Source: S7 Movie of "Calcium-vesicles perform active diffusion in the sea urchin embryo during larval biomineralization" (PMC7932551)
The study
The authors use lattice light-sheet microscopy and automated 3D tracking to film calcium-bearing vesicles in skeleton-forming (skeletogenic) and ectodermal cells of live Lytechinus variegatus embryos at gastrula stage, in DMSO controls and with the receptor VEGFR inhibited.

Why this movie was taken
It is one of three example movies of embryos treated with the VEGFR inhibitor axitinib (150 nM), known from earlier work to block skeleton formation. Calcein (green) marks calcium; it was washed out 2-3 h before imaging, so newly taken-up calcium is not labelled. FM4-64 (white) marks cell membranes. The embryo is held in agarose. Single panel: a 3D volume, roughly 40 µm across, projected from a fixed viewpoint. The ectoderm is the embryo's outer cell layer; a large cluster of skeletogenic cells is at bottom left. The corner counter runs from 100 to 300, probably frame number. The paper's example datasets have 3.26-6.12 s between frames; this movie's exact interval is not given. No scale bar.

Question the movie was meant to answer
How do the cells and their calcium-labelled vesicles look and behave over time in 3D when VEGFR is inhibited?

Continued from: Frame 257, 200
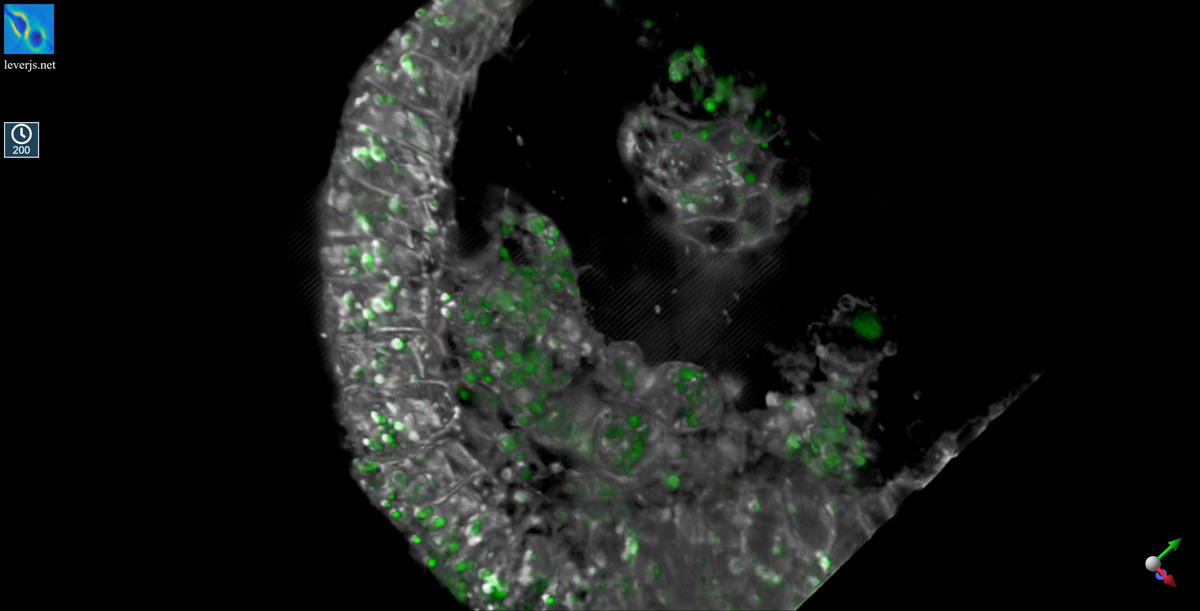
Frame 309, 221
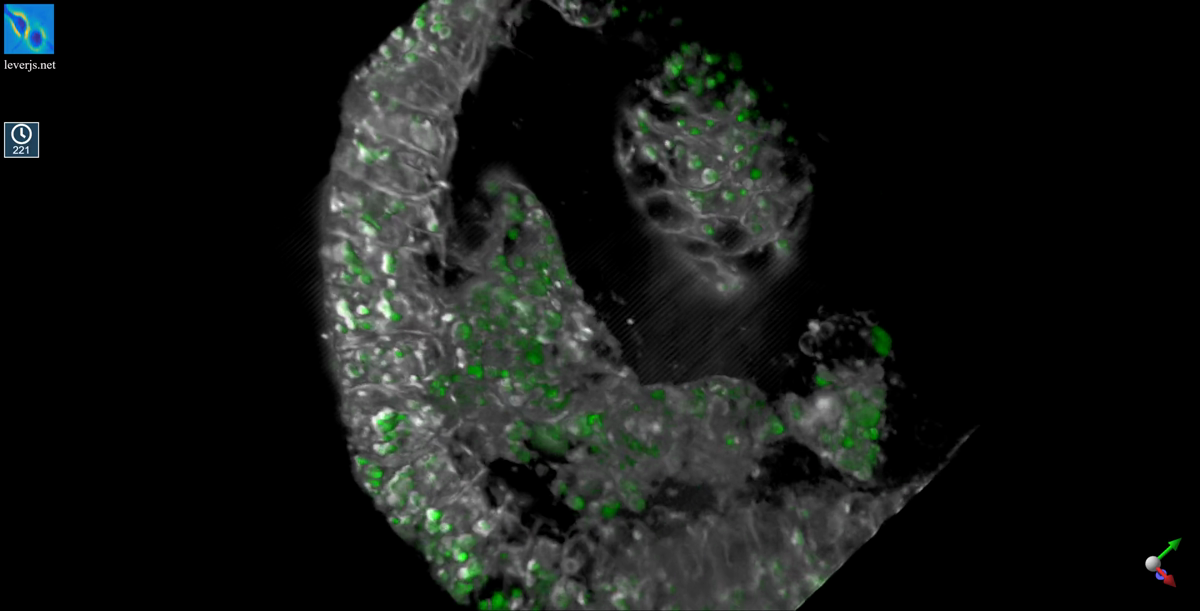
The knob and the body beneath it merge into one continuous band that links the skeletogenic cluster to the second mesenchyme group. The cleft between the knob's two lobes fills early, leaving a single smooth dome, and the curved FM4-64 boundaries fade. The ring of calcein vesicles below opens into an arc, stretches into a column, then scatters along the band. At the paper's frame intervals this took roughly 70-130 s. This weakens my argument against fusion: skeletogenic cells normally form a syncytium, and cytoplasmic mixing is now plausible under VEGFR inhibition, though tight adhesion or overlap would look similar. A larger, blurred calcein body also becomes visible where band meets cluster.

A gap opens gradually between the band and the ectoderm, as if tension lifts the band off. At the last time point the whole embryo jumps, moving archenteron and ectoderm together, so the sudden extra widening there is not cell movement.

The second group compacts around calcein vesicles that are more numerous than before; cells drifting into the volume could explain this as well as vesicle arrival. The clear-centred cell remains at its top with its rim vesicles and large calcein body. The cluster's flank puts out short spikes, then smooths. No calcein rod forms.

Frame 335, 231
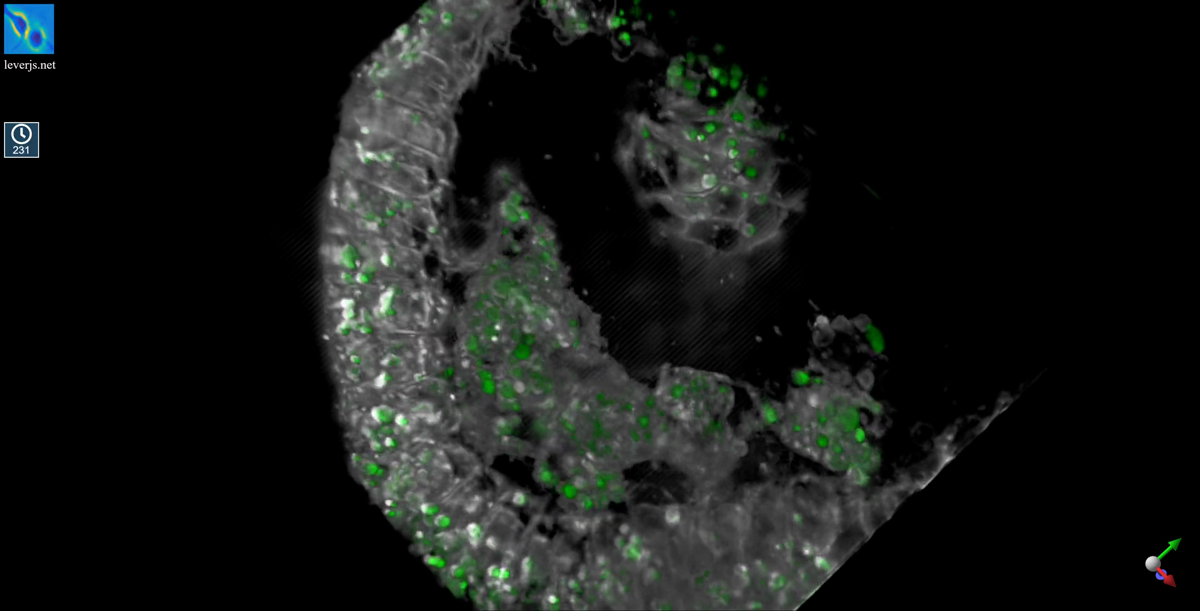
The band beside the skeletogenic cluster regains separate compartments rather than blending further. At its far end, a vesicle-rich patch gathers, then rounds into a raised lobe with a sharp FM4-64 outline, while the part below becomes a smooth, calcein-poor foot reaching the ectoderm. At the paper's frame intervals this took roughly 30-60 s. My case for cytoplasmic mixing therefore weakens: the lobe may be a cell that had only pressed flat, although a cortical bulge of a shared syncytium is still possible.

The band also draws away from the second mesenchyme group. Their broad contact narrows to a thin, stretched link with calcein vesicles near it, as expected if cortical contraction pulls against a lasting adhesion.

The cluster's flank quickly pushes out a blunt lobe edged with short spikes, which persists and then slims, so probing continues under VEGFR inhibition. Calcein vesicles stay clustered in the band's lower lobe, while the larger, blurred body above them fades. The archenteron's early change is only the embryo returning from its brief jump, and the gap under the band stays open afterwards, so that gap is real. No calcein rod forms.

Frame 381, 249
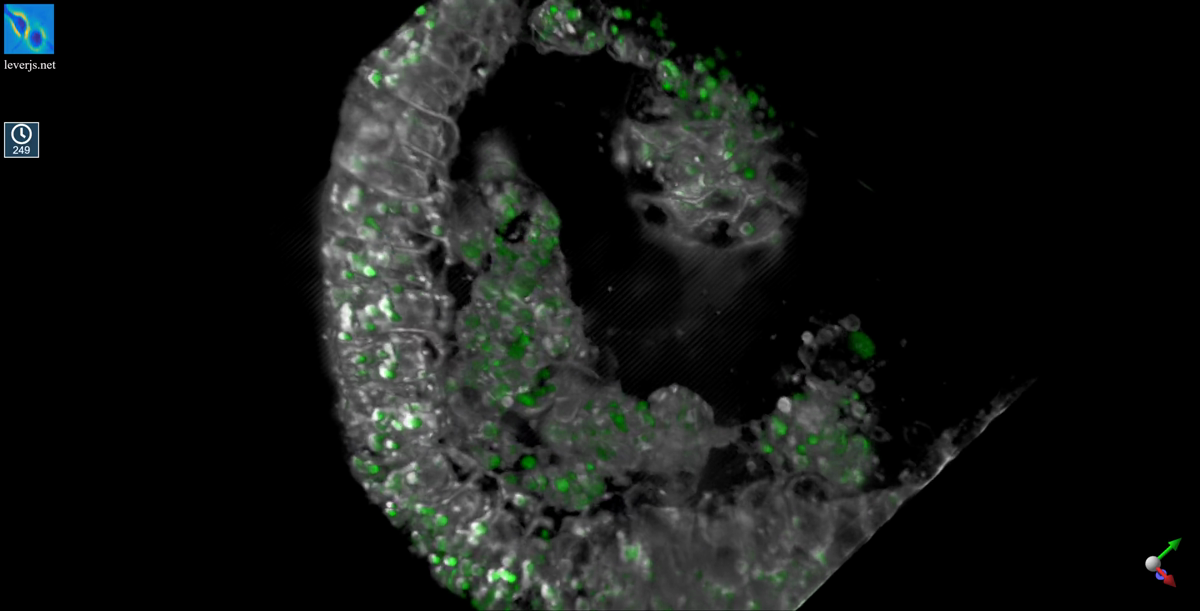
The skeletogenic cluster and its neighbouring band become more clearly separate units while staying in contact. The cluster's blunt flank lobe sprouts brief spikes, then draws in. Curved FM4-64 boundaries sharpen where cluster meets band, and a faint membrane veil extends into the blastocoel there. At the paper's frame intervals this took roughly 60-110 s. This favours adhesion between two compartments, though a narrow syncytial bridge could be hidden.

The band's raised lobe rounds into a smooth dome and loses most of its calcein: its signal falls from about equal to the adjoining band's to roughly a third of it. Because the comparison is within the same time point, shared brightness changes do not explain it. The vesicles may have moved into the band, as in a cortical bulge of shared cytoplasm, or out of the imaged volume. Below the dome, the calcein-poor foot narrows late to a thin film, so the band is lifting from the ectoderm there.

In the cluster's arm, a small dark hollow persists and widens, either a vacuole or a gap between protrusions. The band keeps a blunt process toward the second mesenchyme group, whose clear-centred cell persists with its rim vesicles. No calcein rod forms.

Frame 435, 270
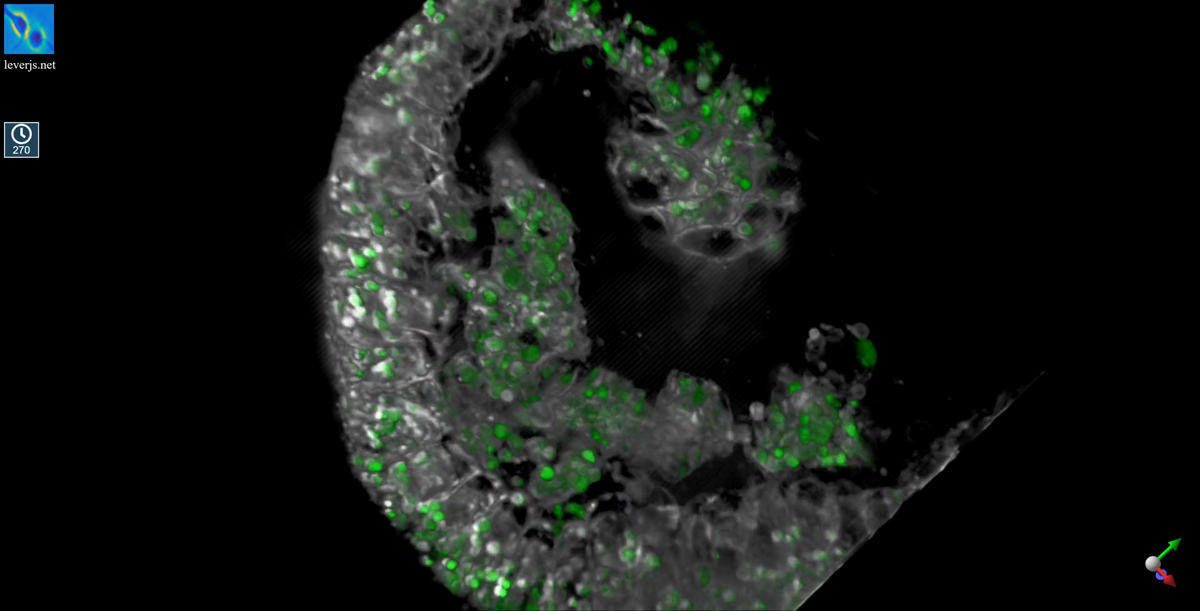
The skeletogenic cluster's arm reaches farther into the blastocoel and then thins at its tip. Its blunt, calcein-poor cap draws out into a long taper, which narrows to a faint, curved filament. At the paper's frame intervals this took roughly 70-130 s. Actin-driven extension followed by withdrawal of cytoplasm is probable, leaving a filopodium or retraction fibre. Meanwhile both flanks sprout short spikes, so broad probing continues under VEGFR inhibition.

The arm's dark hollow narrows to a slit, then closes. That irregular collapse favours a gap between protrusions over a vacuole.

The band's raised lobe stays a smooth dome for most of the interval, then abruptly becomes angular and cleft, with calcein vesicles visible inside. This weakens my inference that its vesicles had moved away for good, although drift could reveal a different cell. Its link to the second mesenchyme group thins.

Calcein drops to about a third and recovers within two or three time points, in every tissue at once, while FM4-64 brightens in step. Both are changes in the displayed signal, so neither calcium release nor uptake, nor membrane gathering in the cluster, is shown. No rod forms.

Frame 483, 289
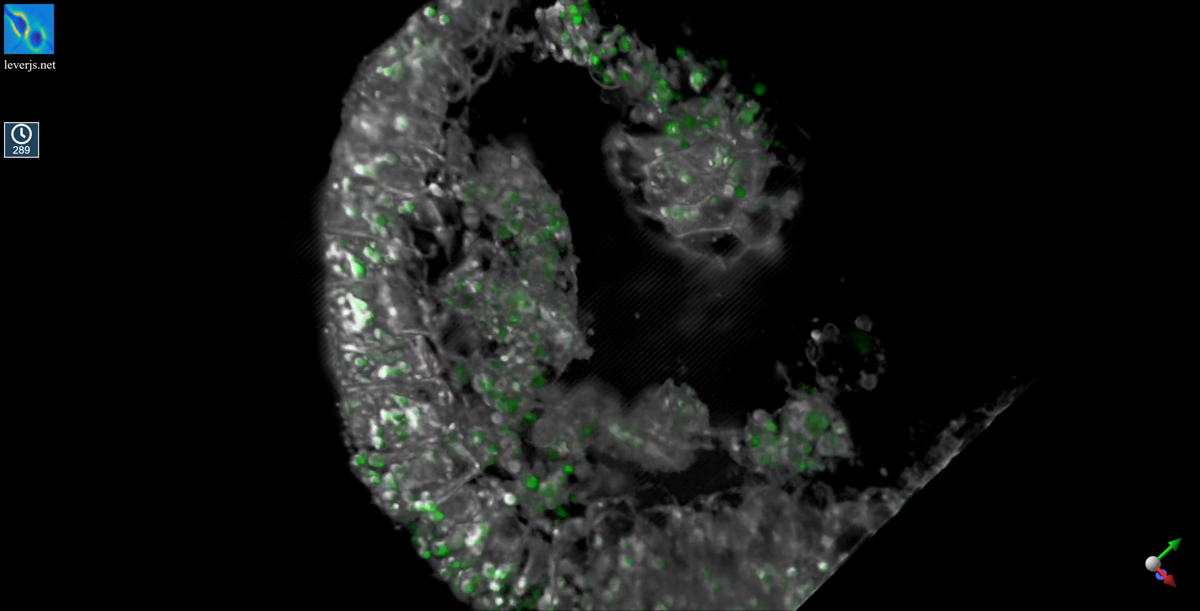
The skeletogenic cluster withdraws the arm's long taper and rebuilds its end as a broad lobe. The curved filament fades early, while the tip swells, narrows again, then widens into a blunt, calcein-poor dome. At the paper's frame intervals this took roughly 60-115 s. The lost taper probably retracted, with cytoplasm and new lamella then filling the tip. The open space between arm and ectoderm becomes crossed by membrane strands, so the cluster seems to be adding contacts there under VEGFR inhibition.

The band's raised lobe extends upright into a narrow finger, then collapses quickly into a rounded, ribbed mound. Its thin link to the second mesenchyme group becomes hard to follow, then is visible again, so lasting separation is not shown. The clear-centred cell, by contrast, comes away from that group's top until dark space separates them, still holding its rim vesicles and a fading calcein body.

Calcein bodies also become faint in the cluster and other tissues, but together and with FM4-64 shifting the opposite way. That is a field-wide change in the displayed signal, so it gives no evidence of calcium release. No rod forms.

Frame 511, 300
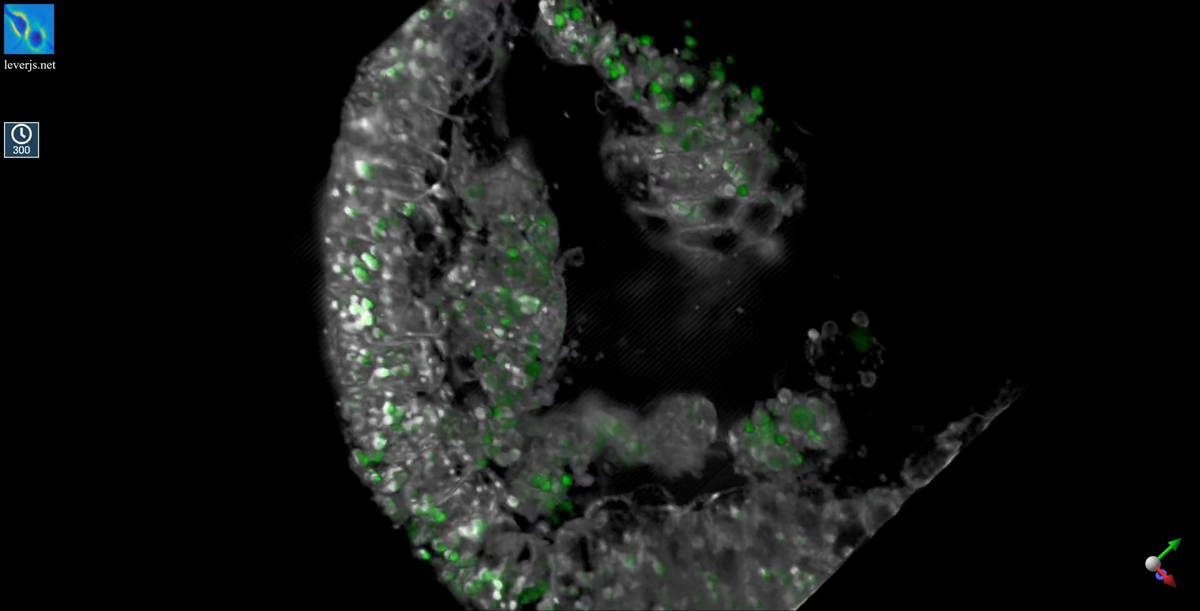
The skeletogenic cluster swaps one protrusion site for another along its free flank. The spike at its lower corner sharpens briefly, then shrinks away, and the margin there becomes smooth and convex, as if cortical tension draws it in. Late on, a thin spike shoots from mid-flank within about 7-12 s at the paper's frame intervals, then curls into a hook or loop. That speed suggests actin-driven extension followed by buckling or folding into a small membrane veil. The arm's tip meanwhile keeps its blunt taper.

The band's raised lobe loses its ribs early and rounds into a smooth dome. Its link to the second mesenchyme group fades, and that group rounds up, so the contact has probably released, though a hidden filament is possible. The clear-centred cell stays apart above it as a ball ringed by vesicles.

Calcein bodies become visible again in the cluster after a dip shared by all tissues, which fits a field-wide change in the displayed signal rather than calcium leaving and returning. Through to the end, probing and vesicle motion continue under VEGFR inhibition, but no calcein rod forms.

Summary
Skeletogenic cells normally store calcium in vesicles, link into a syncytium by filopodia, and deliver mineral to a spicule guided by ectodermal VEGF. Here, with VEGFR blocked, the cells stay motile but show no calcein-filled spicule. The movie spans about 11-20 min if the paper's frame intervals apply.

At clock 100 the cluster carries an arm, filopodia and scattered calcein vesicles, beside a rounded cell packed with large ones. By 134 a vesicle-filled knob, outlined by its own membrane, rests against the cluster, and the packed cell's vesicles form a chain that is later hidden or leaves view. The knob lets go of the cluster by 156, spreads on tissue near the ectoderm by 170 and touches the cluster's flank again by 184. Around 221 knob and neighbours look like one band, thinly linked to a second mesenchyme group at 231. By 300 that group has rounded up, the link is no longer visible, and the cluster is a compact, smooth-flanked mass.

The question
The movie answers partly. Under VEGFR inhibition, skeletogenic cells keep calcein vesicles, mostly scattered through the cluster, and these shift and regroup without forming a spicule (100, 134, 231, 300). The cells keep extending, blebbing, retracting and remaking contacts (134, 184, 231). Ectodermal cells keep a cohesive layer whose calcein pattern changes more slowly: after 20 time points its correlation with itself is 0.53, against 0.34 in the cluster.

In the paper's control movies, spicules show as solid calcein, three-armed or as the base of a rod, and an FM4-64-lined tube continues beyond the calcein. Neither appears here, but the control filmed before spicule formation lacks them too, so this absence alone does not show what inhibition changes. Vesicle speeds need 3D tracking and the exact interval. Calcein rises and falls in all tissues together while FM4-64 does the opposite, and the embryo jumps for single time points at 108 and 221, so brightness and abrupt shifts there are not cell events. Washed-out calcein cannot report new uptake.

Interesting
1. At 100, one rounded cell holds far larger calcein vesicles than its neighbours, with little internal FM4-64 signal. A similar vesicle-packed body lies in another axitinib-treated embryo of the paper. It may be a different mesenchyme type or a cell hoarding calcium it cannot deposit. I am unsure; a skeletogenic marker, with counts in control and axitinib embryos, would test this.

2. Contact between knob, cluster and band comes and goes (156, 184, 231), with membrane boundaries fading and returning. This could be reversible adhesion or narrow syncytial bridges. Confidence is moderate that contacts change, low on fusion. Photoconverting a cytoplasmic protein in one lobe would show whether cytoplasm mixes.

3. A clear-centred cell, ringed by FM4-64-lined vesicles and holding one large calcein body, sits on the second group from 100 and stands apart from it by 289. It could be a dying cell or a vacuolated mesenchyme type. Confidence that it is one lasting structure is moderate, and low on what it is. An apoptosis reporter, a cell-type marker and DMSO controls would help.

